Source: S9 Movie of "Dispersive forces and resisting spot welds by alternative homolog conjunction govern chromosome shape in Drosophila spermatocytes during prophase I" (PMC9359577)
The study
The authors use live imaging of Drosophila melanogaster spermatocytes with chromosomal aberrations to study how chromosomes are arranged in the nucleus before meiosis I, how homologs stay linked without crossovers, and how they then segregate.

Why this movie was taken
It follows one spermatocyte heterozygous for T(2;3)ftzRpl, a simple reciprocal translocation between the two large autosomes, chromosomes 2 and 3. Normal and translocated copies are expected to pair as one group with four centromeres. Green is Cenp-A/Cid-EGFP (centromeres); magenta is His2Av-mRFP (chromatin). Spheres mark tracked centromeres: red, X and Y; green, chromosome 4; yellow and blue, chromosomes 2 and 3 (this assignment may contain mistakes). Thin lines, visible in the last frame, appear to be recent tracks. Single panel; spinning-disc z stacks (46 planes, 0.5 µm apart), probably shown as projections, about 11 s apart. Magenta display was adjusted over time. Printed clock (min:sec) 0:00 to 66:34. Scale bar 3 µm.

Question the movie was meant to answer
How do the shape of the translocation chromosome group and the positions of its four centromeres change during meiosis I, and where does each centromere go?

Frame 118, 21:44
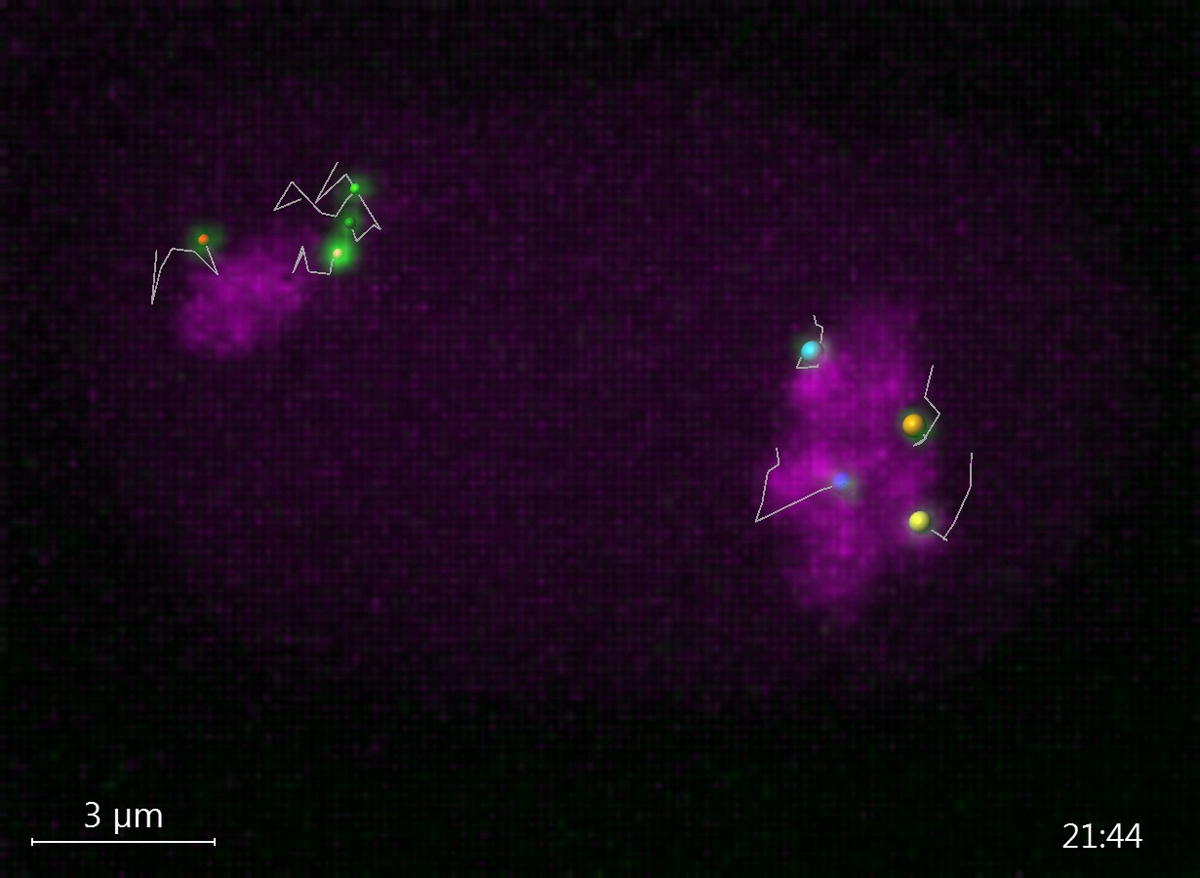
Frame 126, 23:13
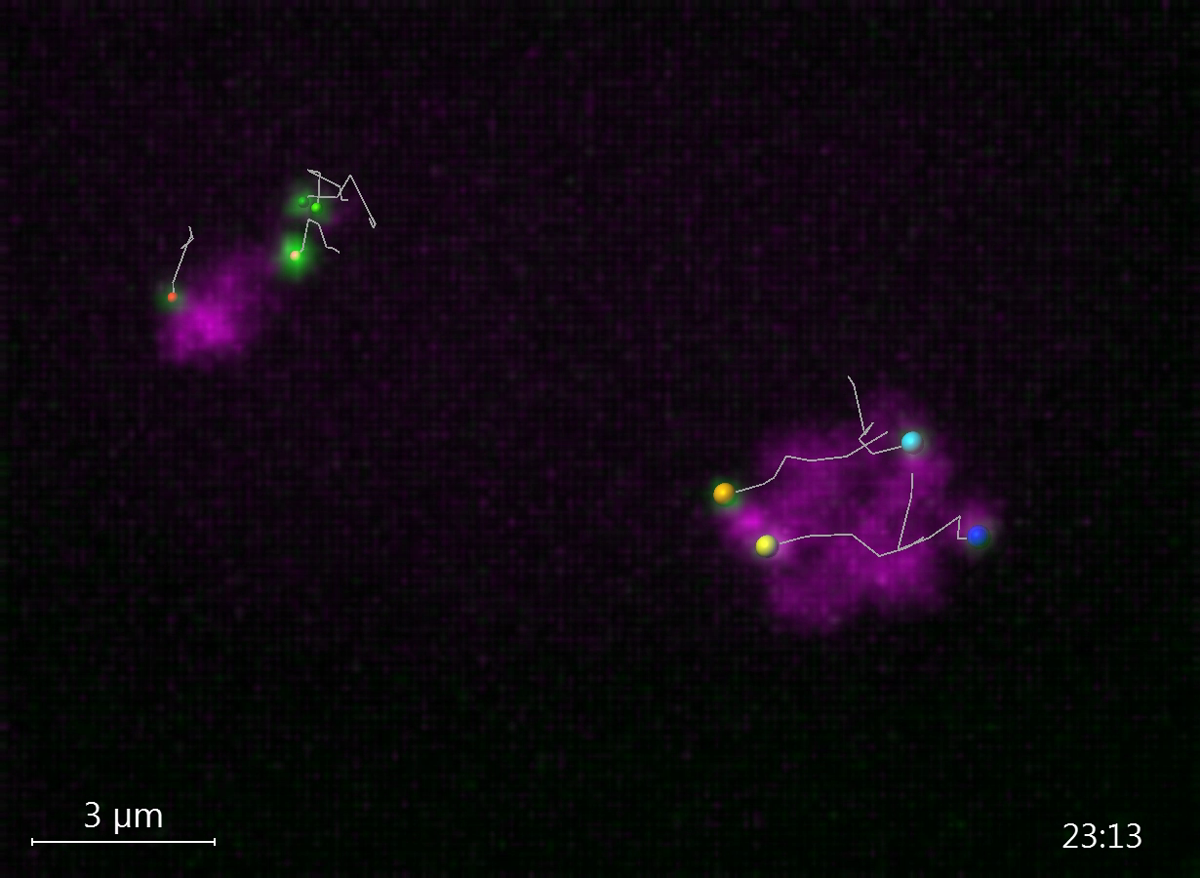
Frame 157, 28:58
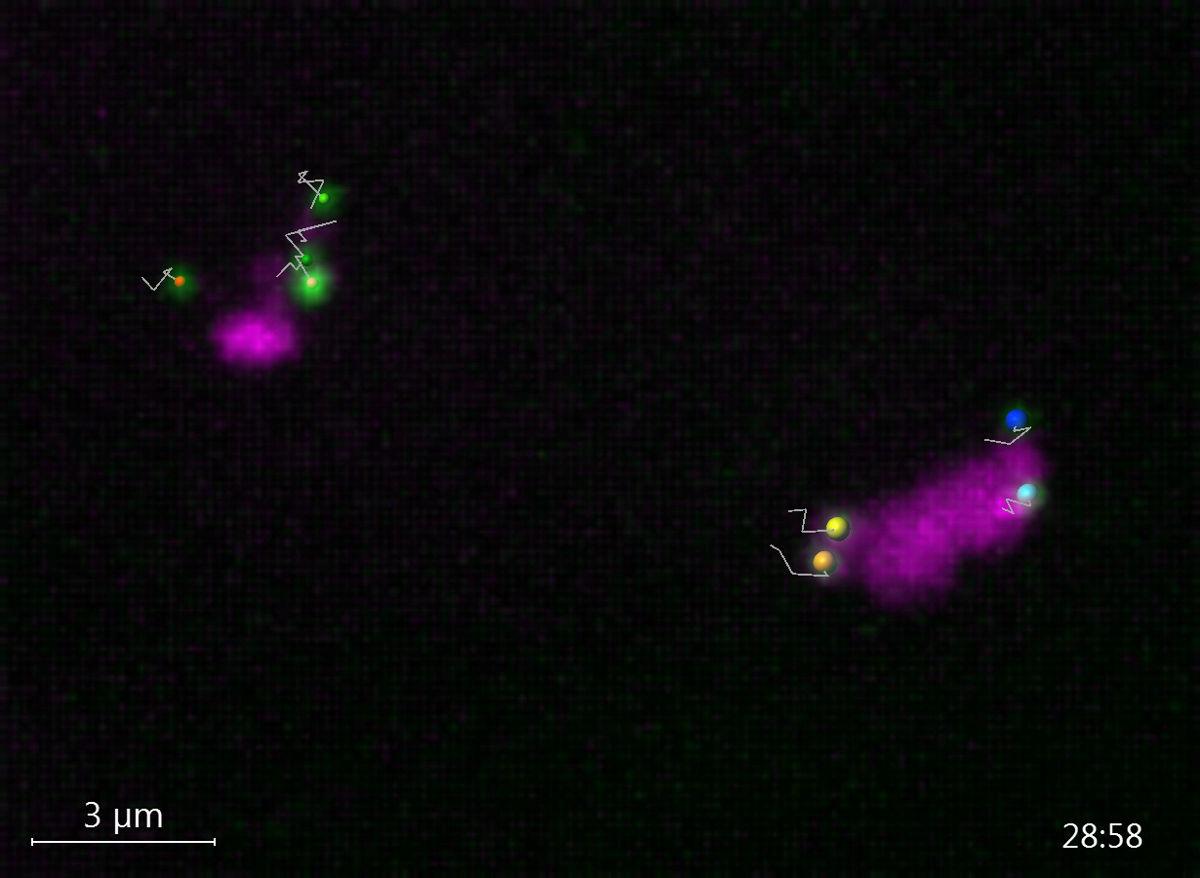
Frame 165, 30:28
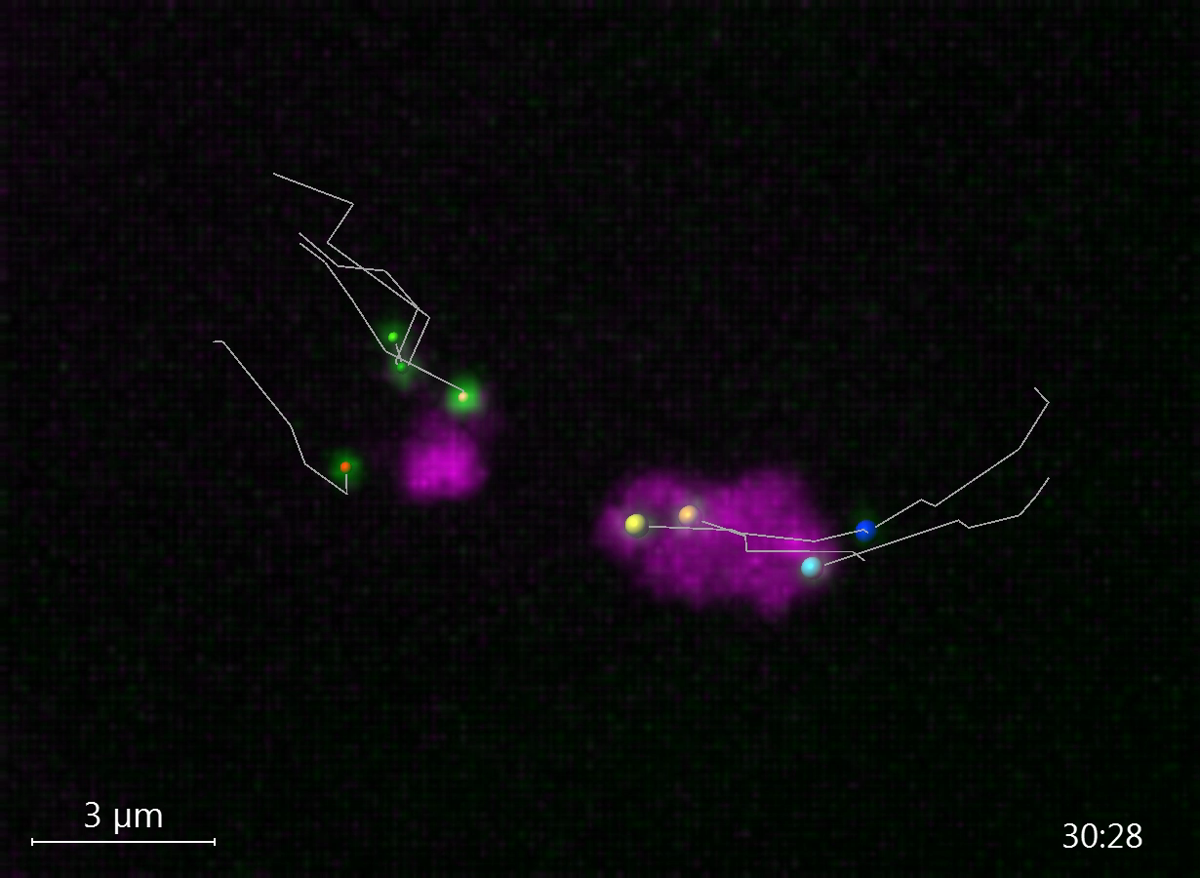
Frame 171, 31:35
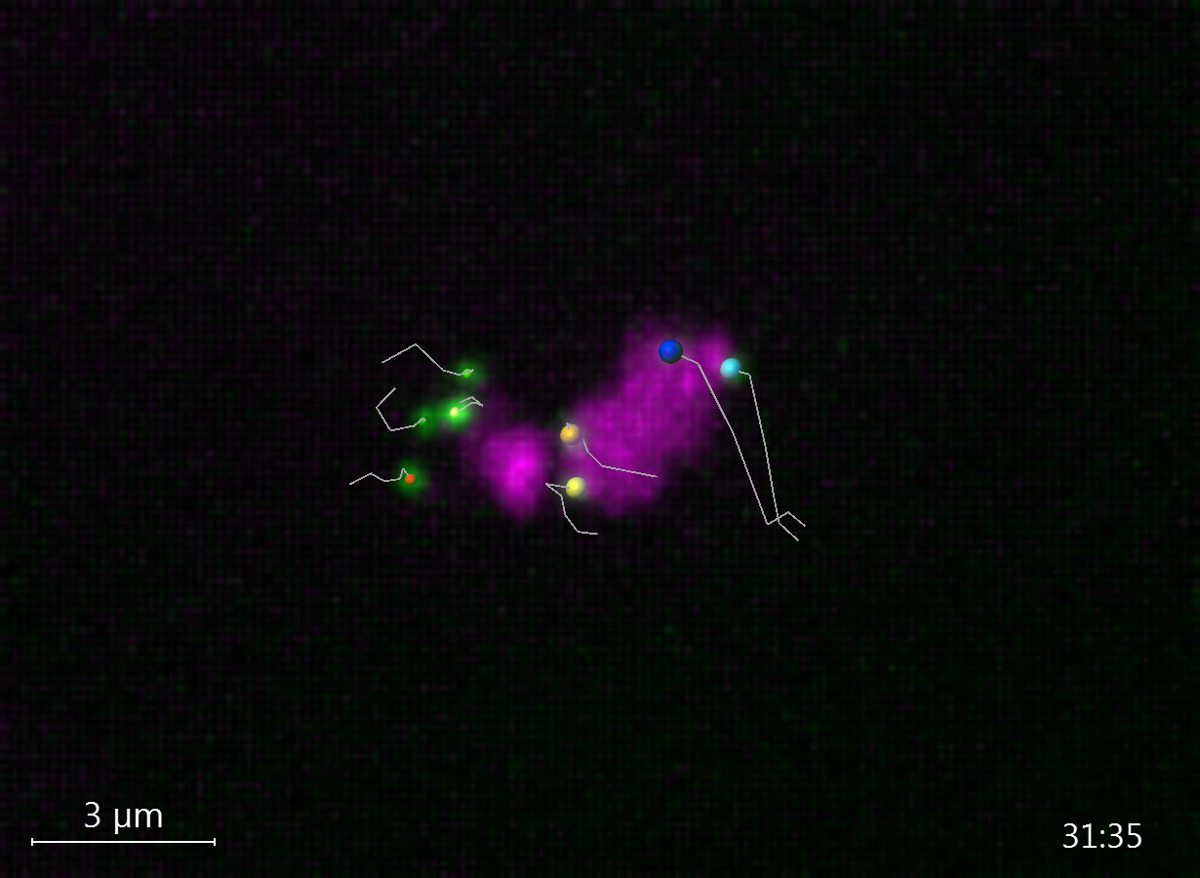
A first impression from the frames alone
Two separate chromosome groups rush toward each other at the same moment after six minutes of waiting. Seen: after mostly local jostling since 23:13, both groups start moving at about 29:43 and each travels about 3.5 µm in 45 s in opposite directions. Inference: simultaneous onset in groups with no visible chromatin connection suggests a spindle-wide trigger, for example merging or reorganisation of microtubule arrays, a pole movement, or contraction of the surrounding membrane-bounded space. Independent kinetochore captures would have to coincide by chance. An invisible thread between the groups is another possibility.

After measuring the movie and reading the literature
Two distant chromosome groups converge within one minute
In one fly spermatocyte, two chromosome groups 11 µm apart began moving together within about 20 seconds of each other, nine minutes after nuclear breakdown; the same double start was not seen in two other cells and it resembles known microtubule-driven chromosome jumps.

First what went against the claim. A spindle-wide trigger needs tubulin or pole imaging, which does not exist here, and repetition. I could test repetition in two other cells. In S13 the quadrivalent makes one large step while XY4 barely moves; in S8 the quadrivalent steps 1.1 µm at frame 185 but XY4 chromatin has no step that survives a change of threshold. A joint start of both masses is therefore seen in 1 of 3 cells, and that one was picked because it looked striking.

Within this cell the observation is solid. After nuclear breakdown its chromosomes sit in two clumps, the translocation quadrivalent and the X-Y and fourth chromosomes. For about six minutes they jitter by 0.2-0.3 µm per 11 s frame. Then XY4 jumps 2.4 µm and, two frames later, 1.2 µm; the quadrivalent slides about 3.65 µm in four frames; separation falls from 11.4 to 4.8 µm in 45 s. Raw signals show it too, and opposing motion excludes stage drift. Onset frames hold at three thresholds.

It is less tidy than first described. One XY4 centromere leads by about two frames, paths converge rather than oppose, and speeds alternate. There is no visible bridge, and the lower edge of the nuclear haze stays put. These disfavour one thread or one contraction, without excluding them.

Timing suggests a known transition. Fig 5C sets nuclear breakdown at 20:59, so the rush starts 8.5-9 min later. In normal spermatocytes the same laboratory found about five quiet minutes, then rapid kinetochore jumps that need Spc105 and microtubules, alongside spindle-driven sweeping to the centre. Our cell is later than that average. Shared competence with separate captures, plus some luck, is enough to explain one coincidence. This cause is inferred, not seen.

S8 gives a weak partial echo: one XY4 centromere jumps about 1 µm one frame before the quadrivalent step, but no XY4 rush follows and the groups meet over about two minutes. S3 and S18 are too coarse.

The source paper brackets the event with stills and does not mention it; S1 Fig shows only quadrivalent reorientation in another translocation. The nearest known paper, PMC5957430, already describes the jumps and sweeping. What remains new is one cell in which two distant groups started within about 20 s. Existing 3D tracks from many cells could show whether that exceeds chance.

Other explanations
1. Discrete spindle-wide event (aster merging, pole movement, bundle zippering) moving both groups directly. For: near-common onset in S9; spindle assembly concentrates chromosomes without kinetochores. Against: alternating steps; no joint mass start in S8 or S13. About 0.15 for this cell; untestable without tubulin.
2. Contraction of the membrane-bounded space. Against: lower edge of residual His2Av haze at about the same height (y about 580-640 px) in frames 150-160 and 171-180. Not clean: right-hand haze dims slightly (4.7 to 3.7), possibly quadrivalent glow. About 0.04.
3. Invisible thread. Against: no bridge at 5x gain, speeds not mirrored, baseline approach uncorrelated (r = -0.15). About 0.02.
4. Projection of a 3D rotation or tracking artefact: raw signals follow and the groups stay together. About 0.04.
5. Chance: within a window of some minutes, two onsets agree to 20 s perhaps one time in ten (rough inference), and this event was picked by eye. Compatible with the favoured account and supported by 1 of 3 cells.

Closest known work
PMC5957430 (opened) is nearest: same lab and cell type, normal karyotype, eight kinetochores tracked in 3D; quiet prometaphase A, then rapid kinetochore jumps needing Spc105 and microtubules, plus kinetochore-independent sweeping to the centre. Left as new here: only that in one translocation cell two distant groups began large moves within about 20 s; I found no statement there on onset synchrony (passages read, figures not seen). 
PMC4042853 (opened): chromosomes begin moving as astral microtubules enter the nuclear space. 
PMC317275 (opened): control bivalents move more in prometaphase than in asp; envelope remnants persist. 
Abstract only: PMC2615114 (threads, fly oocytes), PMC7405647 (anaphase tethers, crane fly), PMC13258745 (actomyosin contraction after NEBD, human cells).

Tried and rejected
Drift, repeated frames, clock gaps and sphere mis-tracking rejected. Haze contraction not supported. An earlier reading that S8 repeats the synchrony was narrowed: the mass test does not support it. Automatic Cid matching gave isolated large steps at frames 148, 154 and 155 (2.2-3.7 µm) with no mass movement, probably mismatches of faint dots, so it is not used for onset. S18 autosome segmentation was unstable. S3 shows separate masses at 23:38 gathered by 27:09, too small and coarse to time.

